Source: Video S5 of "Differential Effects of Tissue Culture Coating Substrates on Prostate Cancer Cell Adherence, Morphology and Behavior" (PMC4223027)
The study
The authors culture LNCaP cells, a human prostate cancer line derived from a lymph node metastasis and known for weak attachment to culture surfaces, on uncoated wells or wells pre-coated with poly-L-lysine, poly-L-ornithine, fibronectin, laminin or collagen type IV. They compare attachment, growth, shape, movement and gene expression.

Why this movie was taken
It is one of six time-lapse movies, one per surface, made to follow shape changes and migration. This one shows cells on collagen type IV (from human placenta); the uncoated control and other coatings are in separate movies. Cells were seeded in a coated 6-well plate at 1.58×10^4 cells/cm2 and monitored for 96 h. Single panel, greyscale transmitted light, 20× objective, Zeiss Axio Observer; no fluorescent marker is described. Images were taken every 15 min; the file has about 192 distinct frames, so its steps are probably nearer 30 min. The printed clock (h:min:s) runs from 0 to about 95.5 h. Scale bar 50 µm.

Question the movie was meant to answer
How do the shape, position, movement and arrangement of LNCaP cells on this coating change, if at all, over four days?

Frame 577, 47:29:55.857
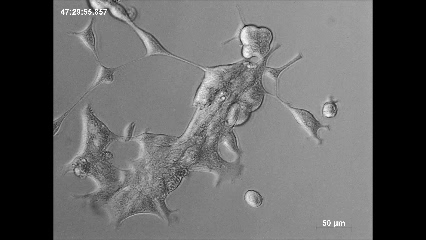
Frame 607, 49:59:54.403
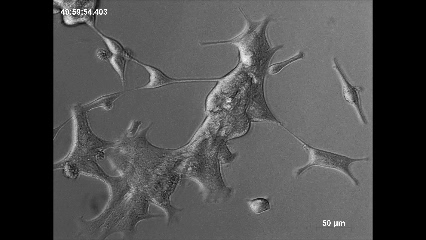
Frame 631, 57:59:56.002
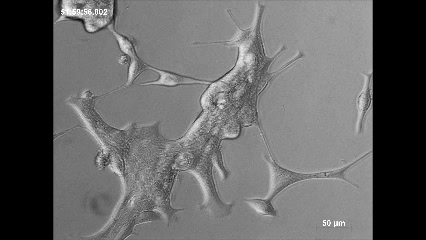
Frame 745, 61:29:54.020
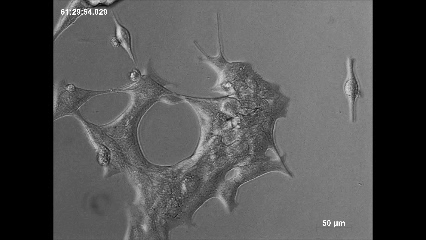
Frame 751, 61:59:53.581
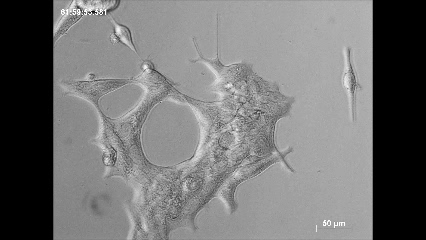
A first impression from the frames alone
Sheet holes nucleate where a cell has just rounded, probably in mitosis. Seen: a sphere in the lower sheet becomes two at 40.5-41 h, an opening appears beside them at 41.5 h, and it is large by 43 h. The central sheet is unbroken at 59 h. A rounded cell with a crescent gap stands there at 59.5 h, a dumbbell lies alone in a hole at 60 h, and the hole reaches about 5,000 µm2 by 61.5 h. Known: mitotic cells reduce substrate adhesion and raise cortical tension. Inference: division acts as the weak point at which a tense, weakly attached sheet dewets. Many other rounded cells open no hole, so local tension must also matter.

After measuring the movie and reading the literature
Some cell-sheet holes open beside rounding cells
In one sheet of prostate cancer cells, 2 of 5 interior holes opened within half an hour to an hour of a cell rounding up at the same spot, but 3 opened without this and 14 of 16 rounded cells left the sheet intact.

The decisive tests, blocking division or sampling every few minutes with nuclear and membrane labels, cannot be run on these files. The test that could be run, randomising where cells round, gave P from 0.005 to 0.16 depending on the distance allowed, so the link is suggestive only.

Both events are in the movie. LNCaP cells on collagen IV gather into a flattened sheet. At 40.5 h one sphere stands in a thin part of it, at 41.0 h there are two, and at 41.5 h an opening lies beside their position and then grows. At 59.5 h a rounded cell sits in a crescent gap where the sheet was whole half an hour before; by 60 h a dumbbell, probably a late dividing pair, lies in a hole that reaches about 4,200 µm2 at 61.5 h. With 30 min between images the order is resolved at the first site but not at the second.

The counts limit the interpretation. Two of five interior holes fit. Two others begin as slits without a sphere, and at the fifth a rim cell rounds only after the hole is open. Fourteen of 16 roundings inside the sheet open nothing, and only one of four divisions clearly seen in the zooms is followed by a hole. A gap had also closed in the first site's strip 3-3.5 h before the hole, so a poorly sealed seam is a serious rival there.

The pattern recurs on uncoated plastic: one clear case, in which a gap hugs a sphere and then lies beside two pinched daughters, one probable and one ambiguous. The uncoated and fibronectin movies also contain holes without prior rounding. In the laminin sheet, the roundings checked left no hole. Collagen IV is not required.

My reading: a sheet parts at weak places, and a rounding cell is sometimes that place. It is neither necessary nor sufficient. That it causes the opening, and that tension or weak adhesion drives growth, is untested; the movies measure no force.

The source paper reports aggregation on collagen IV and sheet-like detachment on scratching; I found no mention of these holes in its passages or in Figure 4. Leaks beside mitotic MDCK cells are known, as are clefts between daughters, and holes that form without division. What remains is a handful of LNCaP cases in which such a gap became a lasting hole.

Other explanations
(a) Stretching or slit opening without division. For: holes 709 and 811 here, NC f144 and f190, FN f166 and f191; holes in MDCK persist after mitomycin-C. Against as sole cause: gaps hugging rounded cells. It operates in several holes; as full explanation of the two focal holes, 0.2.
(b) Reopening of a recently sealed seam, division incidental. For: gap closed at site 1 3-3.5 h before the hole. Against: no such earlier gap seen at site 2 in the frames checked. 0.3 for hole 1.
(c) Reverse order: detachment or opening makes the cell round. For: 30 min steps; gap and sphere together at 59.5 h and at NC f182; hole 877 precedes rounding. Against: at site 1 the sphere precedes the opening and divides. 0.2.
(d) Chance: P up to 0.16. 0.2.
(e) Death or extrusion, not division, at site 2: one body visible later. 0.2.
(f) Imaging artefact: rejected; sharp rims that grow over successive images.
These overlap and do not sum to one.

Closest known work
Nearest, PMC11744050 (opened): MDCK monolayers leak next to mitotic cells, particularly in telophase; alpha-catenin phosphorylation limits it; cites Monster 2021 (not opened) for gaps with an alpha-catenin mutant. Same: division locally breaches a sheet. Differs: small or transient leaks. Left as new: a few cases in LNCaP in which a division-associated gap grows to a lasting hole.
PMC4699652 (opened): E-cadherin interruptions between dividing MDCK cells admit bacteria, and many division sites are not used. Differs: minute clefts.
PMC13469578 (opened): model of spontaneous holes in MDCK on soft substrates; collective stretching; division not necessary. Same: lasting holes; fits the holes here without rounding.
PMC11525174 (opened): rupture of stretched monolayers; most cracks start at free edges, some in bulk. No division trigger in passages read.
PMC7614879 (abstract only): Ras alters cell-substrate interaction during rounding and respreading.

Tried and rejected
Automatic hole detection in all six movies was unreliable: many 'new' holes were old gaps that moved or changed shape, without drift correction; all four laminin candidates were outside bays. No rate per coating is claimed. Of the eight other-movie events zoomed in a check, three had been picked because they looked positive, so they give no unbiased fraction; the other five (NC f144, f190; FN f127, f166, f191) show no rounding that clearly came first (FN f127 has a sphere at the rim as the hole appears, after tearing at f126). Dependence on collagen IV rejected by the uncoated control. Strong claim that rounding is the usual starting point rejected on counts. Randomisation kept only as suggestive. Artefact rejected.

